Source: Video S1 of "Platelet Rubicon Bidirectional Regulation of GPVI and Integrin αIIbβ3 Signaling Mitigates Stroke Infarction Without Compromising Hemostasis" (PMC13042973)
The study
The authors delete the autophagy-related protein Rubicon only in megakaryocytes and platelets of mice, and test what this does to bleeding, thrombus formation, platelet signalling and stroke injury.

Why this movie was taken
It is the control (Rubcn f/f, called WT) recording of the in vivo thrombosis assay; a separate movie shows the knockout. Platelets labelled with the fluorescent dye mepacrine (bright in this greyscale image) were injected through the tail vein. The mesentery was exposed on a translucent stage and viewed by fluorescence microscopy, and a mesenteric arteriole (60–100 µm diameter chosen) was injured with 10% FeCl3. Single panel. The paper's matching still images mark an arteriole and a venule, but the first and last movie frames carry no such labels, so which vessel is which is unsure. The red clock runs from 00:00:00 to 00:20:42, read here as h:min:s (about 21 min). No scale bar is seen in these frames.

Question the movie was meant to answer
After chemical injury in a control mouse, how do the labelled platelets behave in the vessel over time, where do they gather if at all, and does any of that material move?

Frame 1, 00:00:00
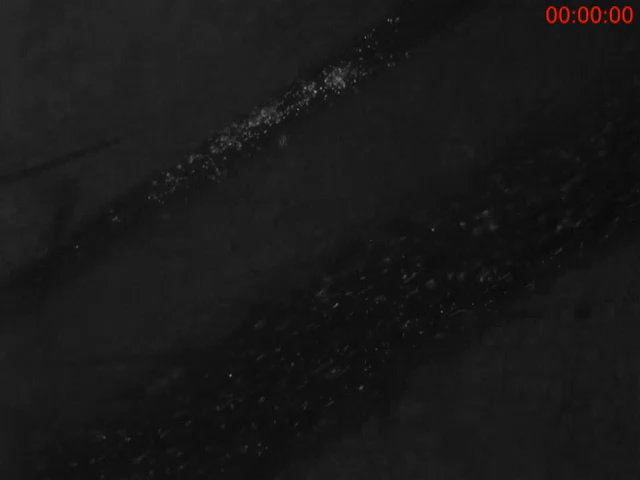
Two mesenteric vessels carry blood past each other here, and mepacrine, a dye that concentrates in platelet dense granules, makes the injected platelets visible; unlabelled platelets and the clotting proteins cannot be seen. Platelets normally pass an intact endothelium without sticking, held quiet by its nitric oxide and prostacyclin. From other work, FeCl3 damages the wall through iron-driven oxidation and red-cell products. Platelets then catch on von Willebrand factor through GPIb, are activated by collagen, thrombin, ADP and thromboxane, and bind one another through integrin αIIbβ3 and fibrinogen. Flow feeds this growth but also pulls on it, so the assay tests how fast a control thrombus builds and how well it holds.

At clock zero, the narrower vessel, probably the arteriole, already holds many platelets along one stretch, as crisp single dots and a few denser clusters, with very few beyond it. That localisation suggests early adhesion at injured wall, so the clock probably starts after FeCl3 was applied, though one frame cannot prove the cells are stationary. In the wider vessel, probably the venule, platelets are scattered, many drawn into short streaks along its axis, as expected of cells carried by flow during the exposure. Neither vessel shows a solid, lumen-filling thrombus.

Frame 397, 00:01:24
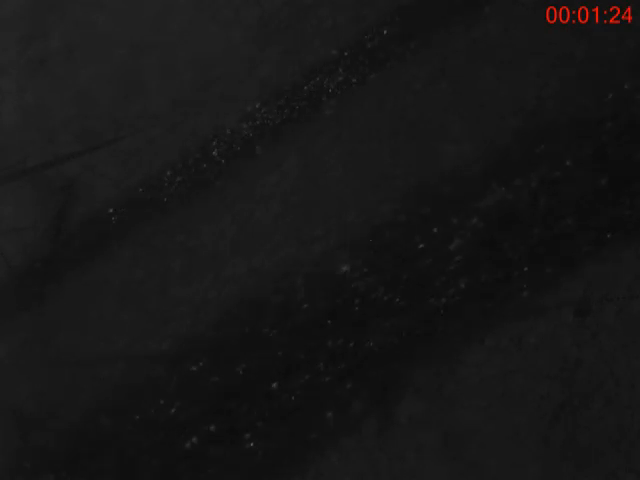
The platelets on the narrower vessel's wall are not building a thrombus yet; if anything, their early deposit is thinning. The densest cluster keeps its place for about the first half minute, which supports the earlier reading of adhesion. It then weakens unevenly, leaving mostly faint single platelets along the same stretch by 01:24.

Shear has probably pulled off platelets held only by short-lived GPIb–von Willebrand factor bonds, before αIIbβ3 could fix them firmly. No clump is seen leaving, however, so loss may be cell by cell. Two alternatives remain: activated platelets lose mepacrine when they secrete their dense granules, and cells that stay under the light bleach. Either would dim attached platelets without removing them, and a small focus change could add to this.

In the wider vessel, platelets keep changing position and form no lasting aggregate, so blood is probably still flowing there. They also look sparser, so fewer labelled platelets may be passing.

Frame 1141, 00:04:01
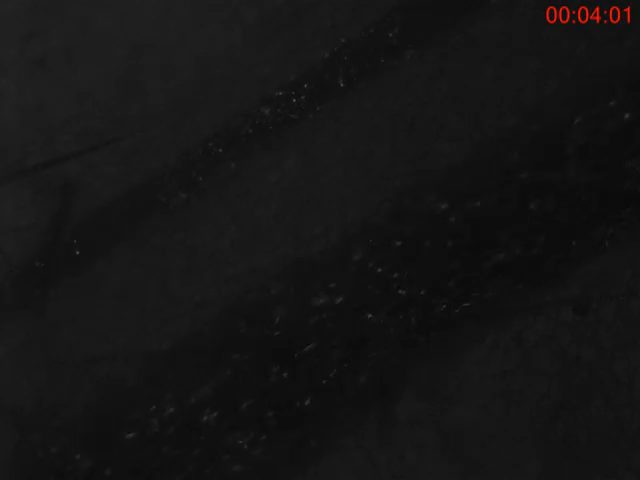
The injured wall of the narrower vessel is still in a lag phase: platelets attach and are lost again without yet building a thrombus. Labelled platelets stay mostly single along the same stretch, but their pattern keeps changing. A small group at one end of it holds its place from about 02:15 to 03:08, then is largely gone by 03:35. That suggests tethering lasting up to about a minute, with too little local ADP, thromboxane and thrombin to lock αIIbβ3 and recruit a second layer. This is inferred, since none of these signals is labelled. Bright platelets reappearing here also make bleaching or dye secretion alone a poor explanation for the earlier thinning; turnover fits better.

In the wider vessel, platelets still change position, and several are drawn into streaks along its axis at 04:01, so blood is probably flowing. Their number recovers after 02:15, so the sparseness I noted earlier was probably just fluctuation. A loose group near 03:08 does not grow into a stable aggregate.

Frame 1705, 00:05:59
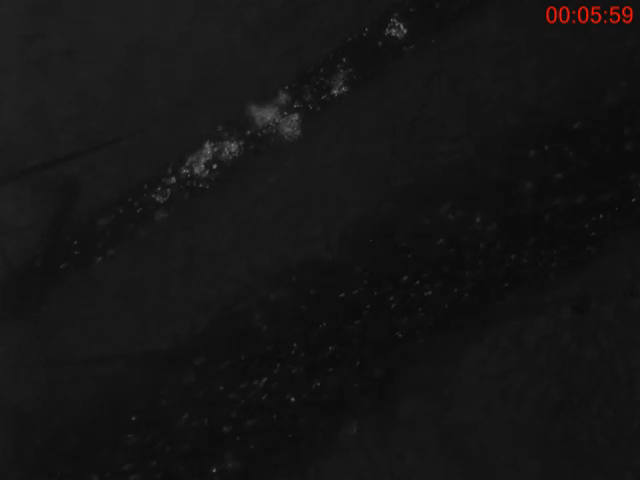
The injured vessel has left its lag phase: platelets now stick to one another faster than flow removes them, and thrombi are growing. A compact cluster appears mid-stretch by 04:20, alongside a small one at one end. Both hold their place and enlarge, unlike the earlier transient groups. From about 05:00 a further patch fills in on the other side of the central cluster, and by 05:21 a second lobe has formed beside it. By 05:59 these are dense, multicellular masses.

This acceleration fits positive feedback: secreted ADP, thromboxane and thrombin probably switch arriving platelets' αIIbβ3 to its binding state, so each layer captures the next. Separate starting points suggest patchy wall damage or local agonist build-up. The central lobes reach across much of the vessel's width, but gaps remain, so occlusion cannot be claimed. No clump visibly detaches.

In the wider vessel, platelets stay scattered and keep changing position without aggregating, so the response is local rather than body-wide.

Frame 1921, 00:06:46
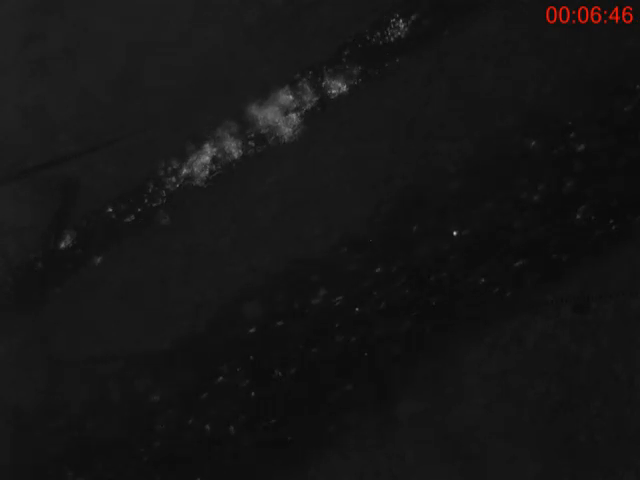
The thrombi in the injured vessel are now growing toward one another, because platelet capture continues to outpace loss. The two central lobes stay in place while the space between them fills, and by 06:46 they form one broad mass. Its hazy part probably extends out of the focal plane, so the thrombus is likely thickening in depth as well as along the wall. On one side, a loose group tightens into a compact clump by about 06:16, and new platelets begin to bridge it to the centre. αIIbβ3–fibrinogen bonds, perhaps with actomyosin contraction, could explain this packing, though recruitment alone might too.

Farther along, a small new cluster persists from about 06:16 and grows, so the adhesive stretch is lengthening. Dark gaps remain and single platelets still change position around the masses, so some flow probably persists. No large fragment visibly breaks away. Platelets in the wider vessel remain scattered and mobile.

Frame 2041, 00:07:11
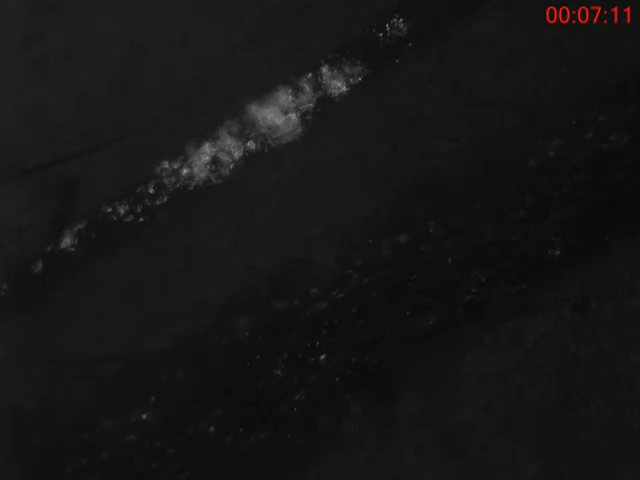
The separate thrombi in the injured vessel are joining into one nearly continuous chain, mainly because the spaces between them fill in place. A small knot of platelets settles in the gap between the two largest masses and holds there while that gap narrows. On the other side, the neighbouring clump enlarges and nearly meets the centre. One large mass also gains a looser fringe toward the opposite wall, leaving less lumen open.

The sparse platelets beyond it become a row of small knots, and the outlying cluster grows, with fresh deposits farther along. Growth is favoured toward this end; the isolated cluster at the other end shrinks, losing nearly half its labelled area while its remaining cells stay sharp. Platelets have probably peeled off it a few at a time, so its bonds are weaker than those in the main chain. Flow may be carrying ADP, thromboxane and thrombin toward the growing end, or the wall damage may simply extend farther there. Flow direction isn't clear enough to decide.

Dark spaces persist, but unlabelled platelets, red cells or fibrin could occupy them, so they don't prove open channels. No fragment visibly detaches. Platelets in the wider vessel remain scattered and mobile.

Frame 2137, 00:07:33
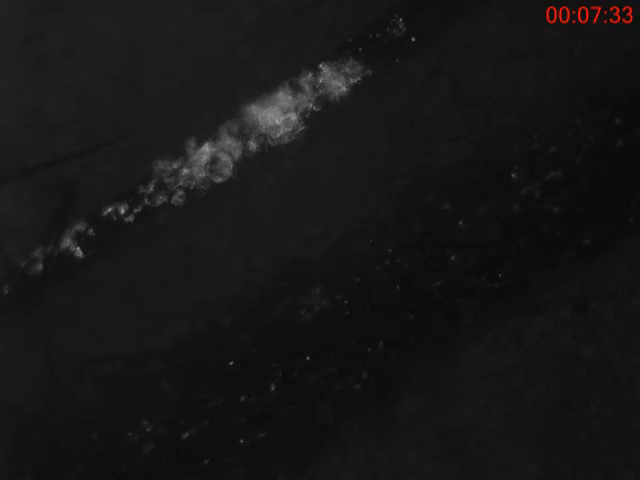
The injured vessel's thrombus is now consolidating as much as lengthening. Its main masses stay anchored, while platelets along one edge organise into rounded clumps. The largest sharpens from a loose patch from about 07:18 and by 07:33 has a bright rim around a dimmer centre; a smaller, similar clump forms next to it. New platelets may be coating a core that has secreted its mepacrine with its dense granules. Alternatively, the centre may be unlabelled: other FeCl3 studies describe platelets gathering on red-cell or endothelial debris.

Farther along, the small knots thicken and the outlying clusters keep gaining platelets, while the isolated cluster at the other end fades and looks sparser. This strengthens the asymmetry noted earlier, so local capture probably still depends on wall damage or agonist supply.

No large fragment visibly detaches, and occlusion remains unproven. In the wider vessel, platelets still change position; loose groups at 07:18 and 07:33 could be small aggregates passing through, but neither is shown to settle or to come from this thrombus.

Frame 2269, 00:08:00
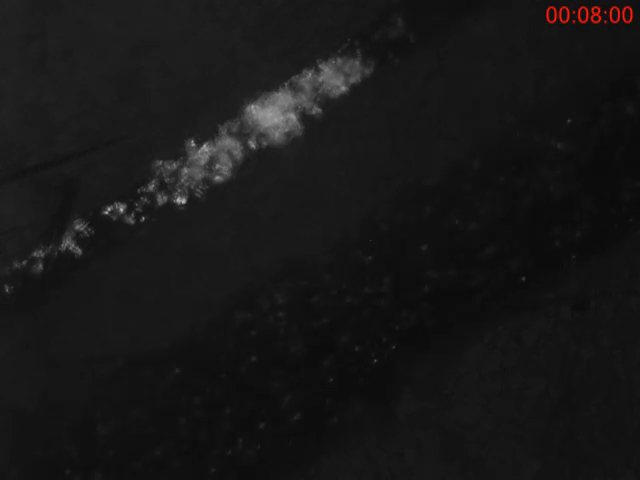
The thrombus is now growing by thickening rather than by spreading: its main masses stay anchored and keep nearly the same outline for half a minute, yet their platelet signal rises by about a fifth, and by about a third in the clump nearest the isolated cluster. Arriving platelets are probably still joining αIIbβ3-linked neighbours, stacking in depth or filling recesses. Firm αIIbβ3–fibrinogen bonds, perhaps reinforced by fibrin, could explain the stable outline, though neither is labelled.

Until about 07:49 the large rounded clump keeps its bright rim and dim centre. By 07:56–08:00 that rim is broken into bright patches and short bands, while the smaller clump beside it brightens. Platelets may be rearranging or packing together there, but the wider vessel's platelets and the isolated cluster blur at the same time, so a focus shift or tissue movement probably contributes. I would not read this as loss of the core or as contraction.

The outlying deposits brighten and look more continuous, suggesting continued capture, although dark gaps remain. No large fragment visibly leaves. In the wider vessel, the loose group seen at 07:33 does not persist, and platelets keep changing position, so blood there is probably still flowing.

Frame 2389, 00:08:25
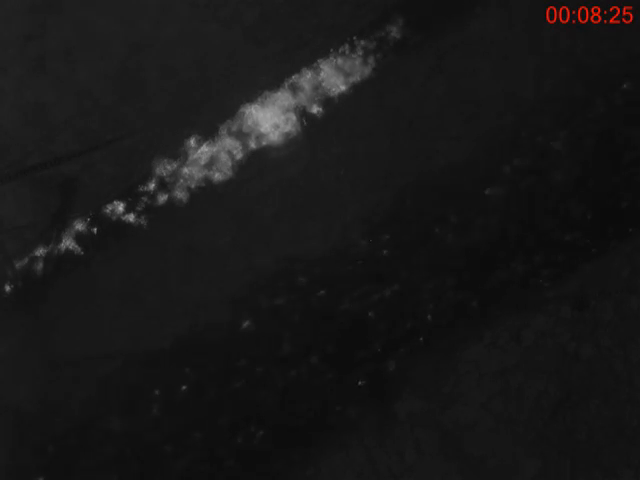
The thrombus is still gaining platelets inside a nearly fixed outline. Its main masses stay anchored while their labelled signal rises by another fifth or so, and the narrow join between the central mass and its neighbour looks fuller by 08:25. Arriving platelets probably fill these recesses, where flow is slower and ADP and thrombin can linger; closer packing alone would not add this much signal.

The bright patches and bands on the rounded clump fade into a more even texture once the tissue, briefly blurred near 08:08, sharpens again. This supports a focus effect at 08:00 rather than platelet rearrangement. From 08:13 the isolated cluster also becomes clearer and brighter, with single platelets bridging it to the main thrombus. Blur accounts for some of its dimness around 08:00, but its earlier shrinkage happened while its cells were sharp, so this is probably a mix of refocusing and renewed capture.

No large fragment visibly detaches. Platelets in the wider vessel keep changing position, some as short axial streaks, so blood there is probably still flowing.

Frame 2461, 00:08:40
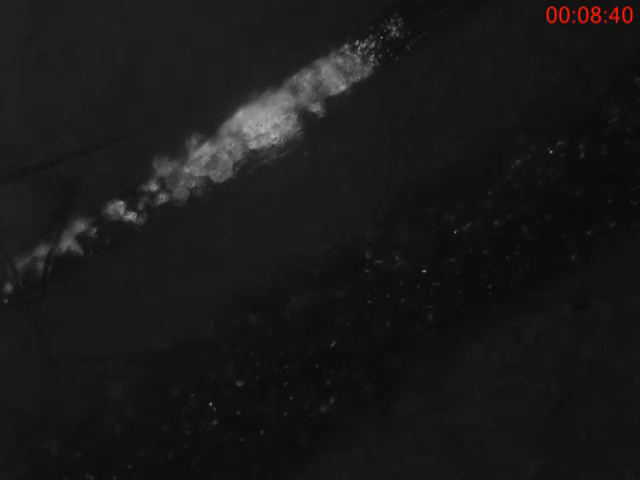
The thrombus stays anchored with almost the same outline until 08:36. The abrupt change by 08:38 comes from a new focal plane, since platelets in the wider vessel sharpen at the same moment, so I don't read it as growth or rearrangement.

The new plane does show the thrombus's depth. The central mass has a sharp, granular face on one side and haze on the other, and its neighbour resolves into rounded, packed lobes, so platelets are stacked through several planes, as I suspected at 06:46. The isolated cluster resolves into many separate platelets, probably a loose layer on the wall where cohesion through αIIbβ3 is still weak.

Fine streaks now lie alongside the central mass, and one lies beyond the isolated cluster. They may be platelets carried through a remaining channel, which would argue against full occlusion, but strands of fibrin-bound platelets or vessel-wall fibres could look similar. No large fragment visibly detaches. Platelets in the wider vessel keep changing position and remain dispersed.

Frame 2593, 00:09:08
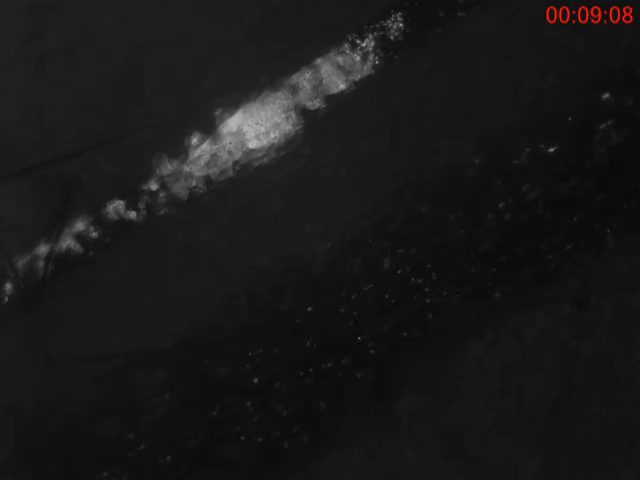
The thrombus remains a stable, anchored plug, with little net growth in this half minute. Its central mass becomes evenly granular as the hazy face gradually clears, and small clumps along that edge sharpen too. Because some knots in the neighbouring stretch dim meanwhile, slow focus drift probably explains much of this, rather than new packing.

The fine streaks beside the central mass keep nearly the same place throughout, so they are more likely attached platelets drawn out along the flow, fibrin-bound platelets or wall fibres than cells in transit. That weakens my 08:40 suggestion of a channel there. The streak beyond the isolated cluster, however, is gone by 08:44, and single platelets appear in different places beyond it later. Some blood probably still moves at this end, perhaps through a side branch or a leak past the plug, so full occlusion remains unproven.

The isolated cluster looks brighter and denser by 09:08, suggesting modest capture, though focus may contribute. No large fragment visibly detaches, and the wider vessel's platelets stay dispersed and mobile.

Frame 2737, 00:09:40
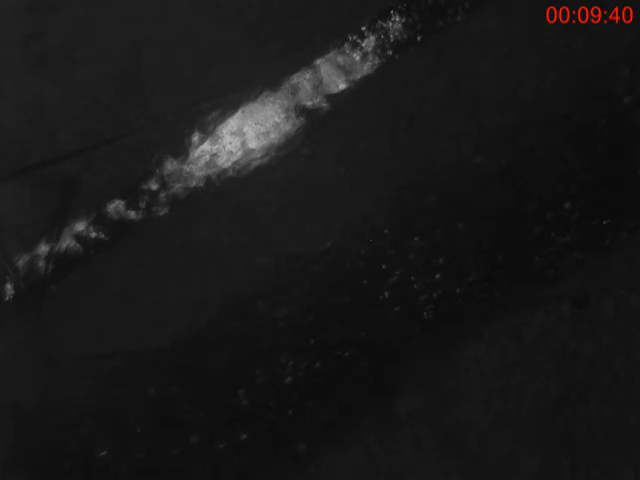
The thrombus stays anchored while its two largest masses come to look like one body. Over the half minute, the boundary between the central mass and its lobed neighbour gradually disappears, and by 09:40 an even, granular texture runs through both, tapering toward the outlying deposits. Platelets may be packing more tightly through αIIbβ3 and actomyosin contraction, or new cells may be filling the seams. However, the wider vessel's platelets become fainter by 09:33–09:40, so the focal plane is probably still drifting and may simply be revealing a join that already existed.

Rounded clumps along the edges give way to fine strands lying mostly along the vessel, again in nearly fixed places. This favours attached platelets, fibrin or wall fibres over cells in transit.

Beyond the isolated cluster, single platelets are more numerous at 09:40 and differently placed, so some blood probably still reaches that end. The outlying deposits no longer gain signal and dim a little, no large fragment visibly detaches, and the wider vessel's platelets stay mobile.

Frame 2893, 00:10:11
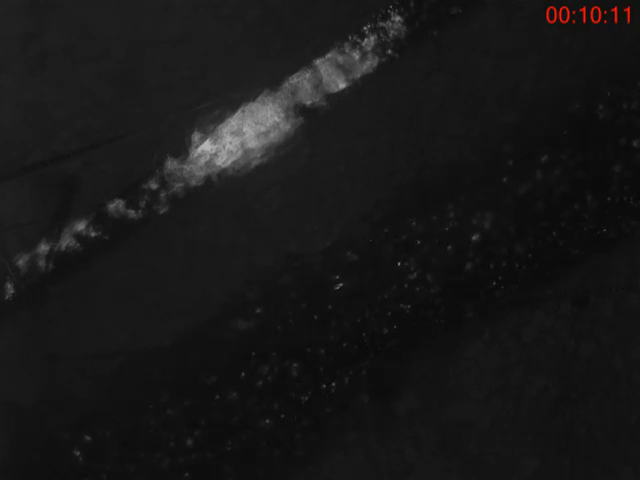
The thrombus has stopped gaining labelled platelets and is starting to dim in place: its joined masses, outlying deposits and isolated cluster keep the same positions and almost the same outline, but the main masses and outlying deposits lose roughly a tenth or more of their signal in half a minute. Capture has therefore become too slow to hide the loss of dye. Because the shape does not shrink, bleaching or release of mepacrine with the dense granules explains this better than platelets leaving. Flow past the plug may have fallen enough to limit delivery of new platelets, or a mature, fibrin-supported surface may no longer recruit them; neither flow nor fibrin is measured here.

The central mass looks coarser, with more visible strands, and its fringe is slightly less distinct by 10:11. Contraction or fibrin could do that, but a small focus change is as likely, so I don't count it as remodelling.

Beyond the isolated cluster, only a few platelets remain visible at 10:11, so the increase at 09:40 did not last. No large fragment detaches. In the wider vessel, platelet numbers vary widely from frame to frame around an unchanged average, and the cells stay dispersed and keep repositioning. Circulating labelled platelets therefore remain available, and the slowdown is unlikely to reflect their exhaustion.

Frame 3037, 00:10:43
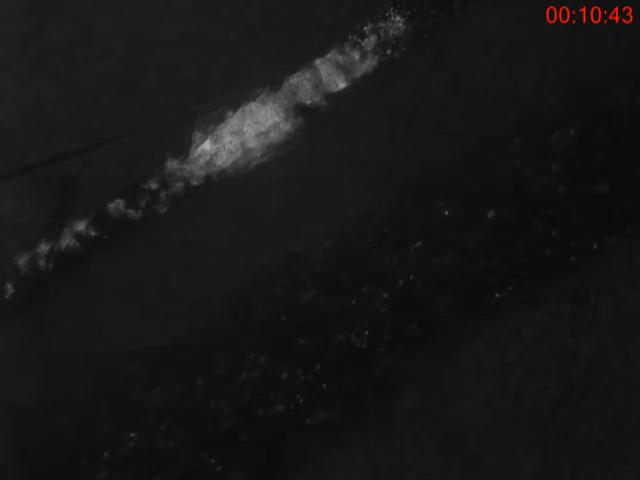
The thrombus stays at its plateau: the joined masses, outlying deposits and isolated cluster hold their places and outlines for another half minute. It now withstands whatever flow remains without visibly losing a fragment, as expected if αIIbβ3 bonds, and perhaps fibrin, hold the platelets together.

The central mass dims by a further eighth or so while its shape and internal pattern persist. Steady bleaching, continuing mepacrine release or slight defocus would each do this without platelets leaving, so I don't read it as dissolution. Little new signal is added at the edges, so fresh capture must be slow.

In the wider vessel, platelets keep changing position without settling. Some frames near 10:36–10:43 show few of them and others many, but the average does not fall, so labelled platelets are still arriving in uneven groups rather than running out. Beyond the isolated cluster, only a few faint platelets appear, which leaves any remaining flow there unresolved.

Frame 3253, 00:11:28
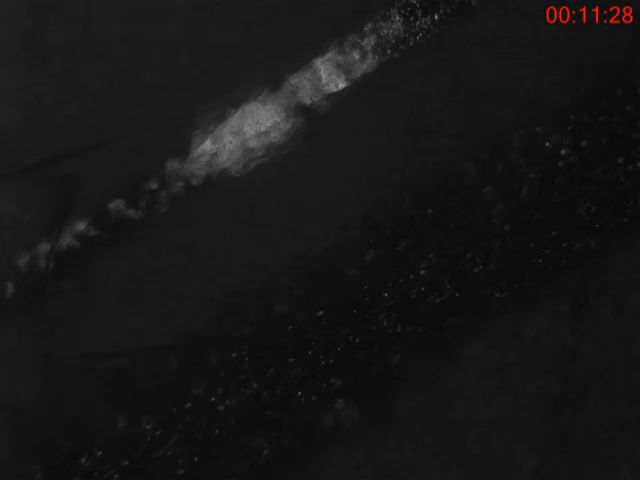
Platelets are now crowding into the injured vessel just beyond the isolated cluster, while the main thrombus stays at its plateau. From about 10:50 single platelets appear there, and by 11:28 they form a crowded, dotted stretch continuing along the vessel. None keeps its place for even two seconds, unlike the platelets that caught on this wall earlier, so they are probably suspended in moving blood rather than tethered. They show as round dots rather than streaks, which suggests slow blood held up against the plug. A slight focus change may add to their sudden visibility, since about a third more platelets also become visible in the wider vessel. Either way, platelets still reach this end, but that doesn't show flow through the thrombus.

The central mass and outlying deposits keep their outlines but go on dimming. Platelets in the wider vessel are crisp and mostly still changing position. Dimming of attached platelets but not circulating ones favours bleaching or mepacrine release over defocus or depletion. No large fragment visibly detaches.

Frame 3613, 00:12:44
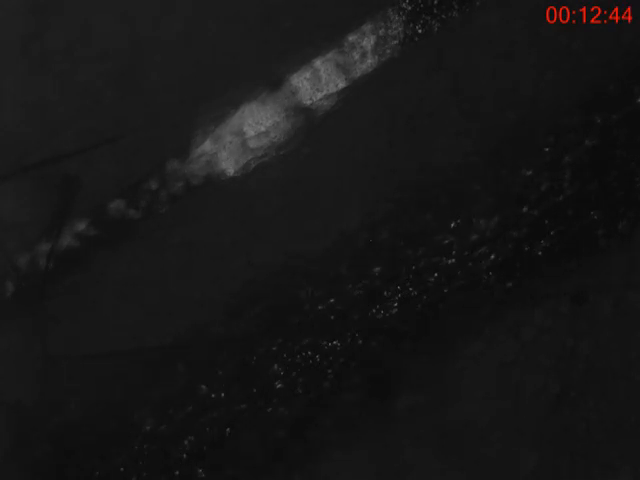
The thrombus is consolidating toward the isolated cluster: compact platelet material now runs almost continuously from the nearest large mass to that cluster, with straight sides that probably follow the vessel wall. This mass brightens slightly while the central mass dims by about a seventh, so it is probably still taking up freshly labelled platelets, though packing through αIIbβ3 and contraction, or a focus shift, could also hide the seams. Occlusion is now more plausible, but flow isn't measured. Single platelets still crowd just beyond this column, more sharply separated from it by 12:44 and never staying in place, as if suspended in slowed blood against its face.

In the other large mass, the surface smooths around small dark pits, perhaps trapped unlabelled cells, and a bright corner that emerges by 11:53 then stays put. A faint flap also becomes visible beside its neighbour and stays attached. The outlying deposits blur and dim in place, so I don't read that as loss. No large fragment detaches.

The wider vessel's platelets are starting to settle. From about 12:00 a small mid-vessel group keeps its place, and more platelets hold position near it by 12:44, while most others still move. FeCl3 may have reached this wall too, letting von Willebrand factor capture platelets, or its blood may be slowing.

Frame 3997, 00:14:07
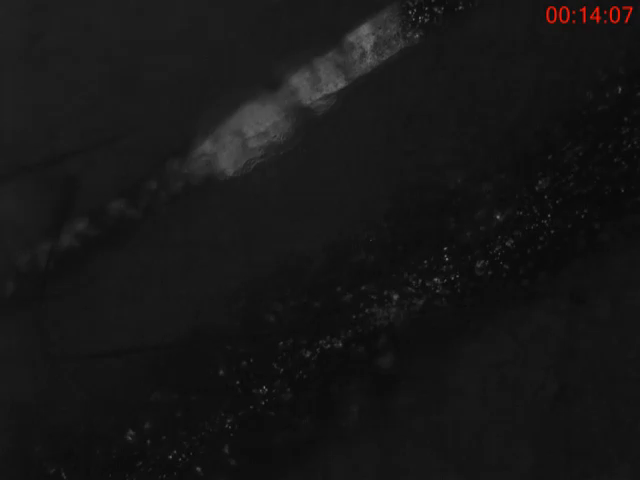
The thrombus stays anchored with nearly the same outline, and the only part still gaining signal is the stretch next to its exposed face. The former isolated cluster brightens by nearly half and changes from loose, separate cells into solid material with a sharp edge, while the central mass dims. Platelets are therefore being incorporated there, probably through αIIbβ3, even though the face has not advanced. Single platelets still crowd against it and keep changing position, so supply continues.

The central mass and outlying deposits dim gradually in place, and the central mass loses its fine grain. Because platelets in the wider vessel stay crisp, bleaching or mepacrine release remains likelier than dissolution, though local defocus may blur the texture. Darker bands still cross the column toward the sharp face, so its packing is less uniform than I implied at 12:44. The flap and edge strands stay attached, and no fragment detaches.

In the wider vessel, the settling noted at 12:44 becomes a clear second platelet response. The mid-vessel group keeps its place throughout and grows denser, with a hazy base by about 13:35–14:07. Further groups hold on either side of it, and the amount of platelet signal staying in place more than doubles. Single platelets still move between them, so this vessel is not visibly blocked. Wall attachment and αIIbβ3 bridging would explain this better than chance passage.

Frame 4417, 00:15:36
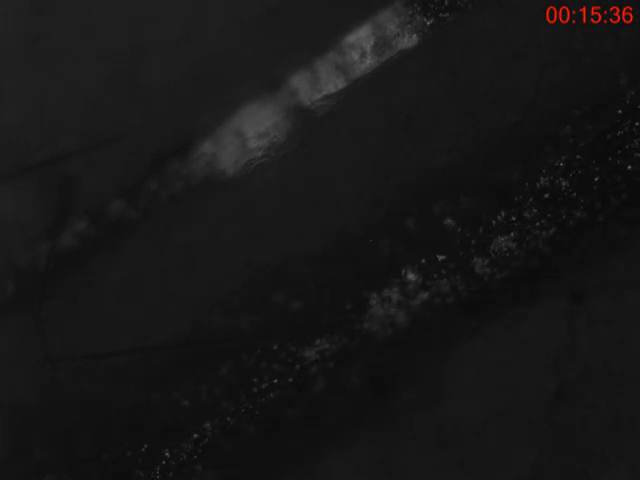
The wider vessel's attached platelets are gathering into denser groups and spreading along it. The mid-vessel group keeps its place and is clearly clustered by 15:36, and groups on either side of it enlarge, most of all toward the end where few had settled before. Other platelets remain scattered and keep repositioning, so the vessel is not visibly blocked. FeCl3 may have spread through the tissue and injured this wall too, allowing von Willebrand factor and αIIbβ3 to hold platelets, or slowed blood may be letting them clump. These are still loose groups rather than solid thrombi.

The main thrombus remains anchored, its body dims slightly and it sheds no visible fragment. Its exposed face continues to gain signal, by about a third, and from about 14:51 one corner brightens and reaches a little into the crowded platelets. Those platelets drift, on balance, toward the face, slowly enough to be followed over two seconds. This end is therefore probably the upstream side of the plug, fed by very slow blood, and capture there continues.

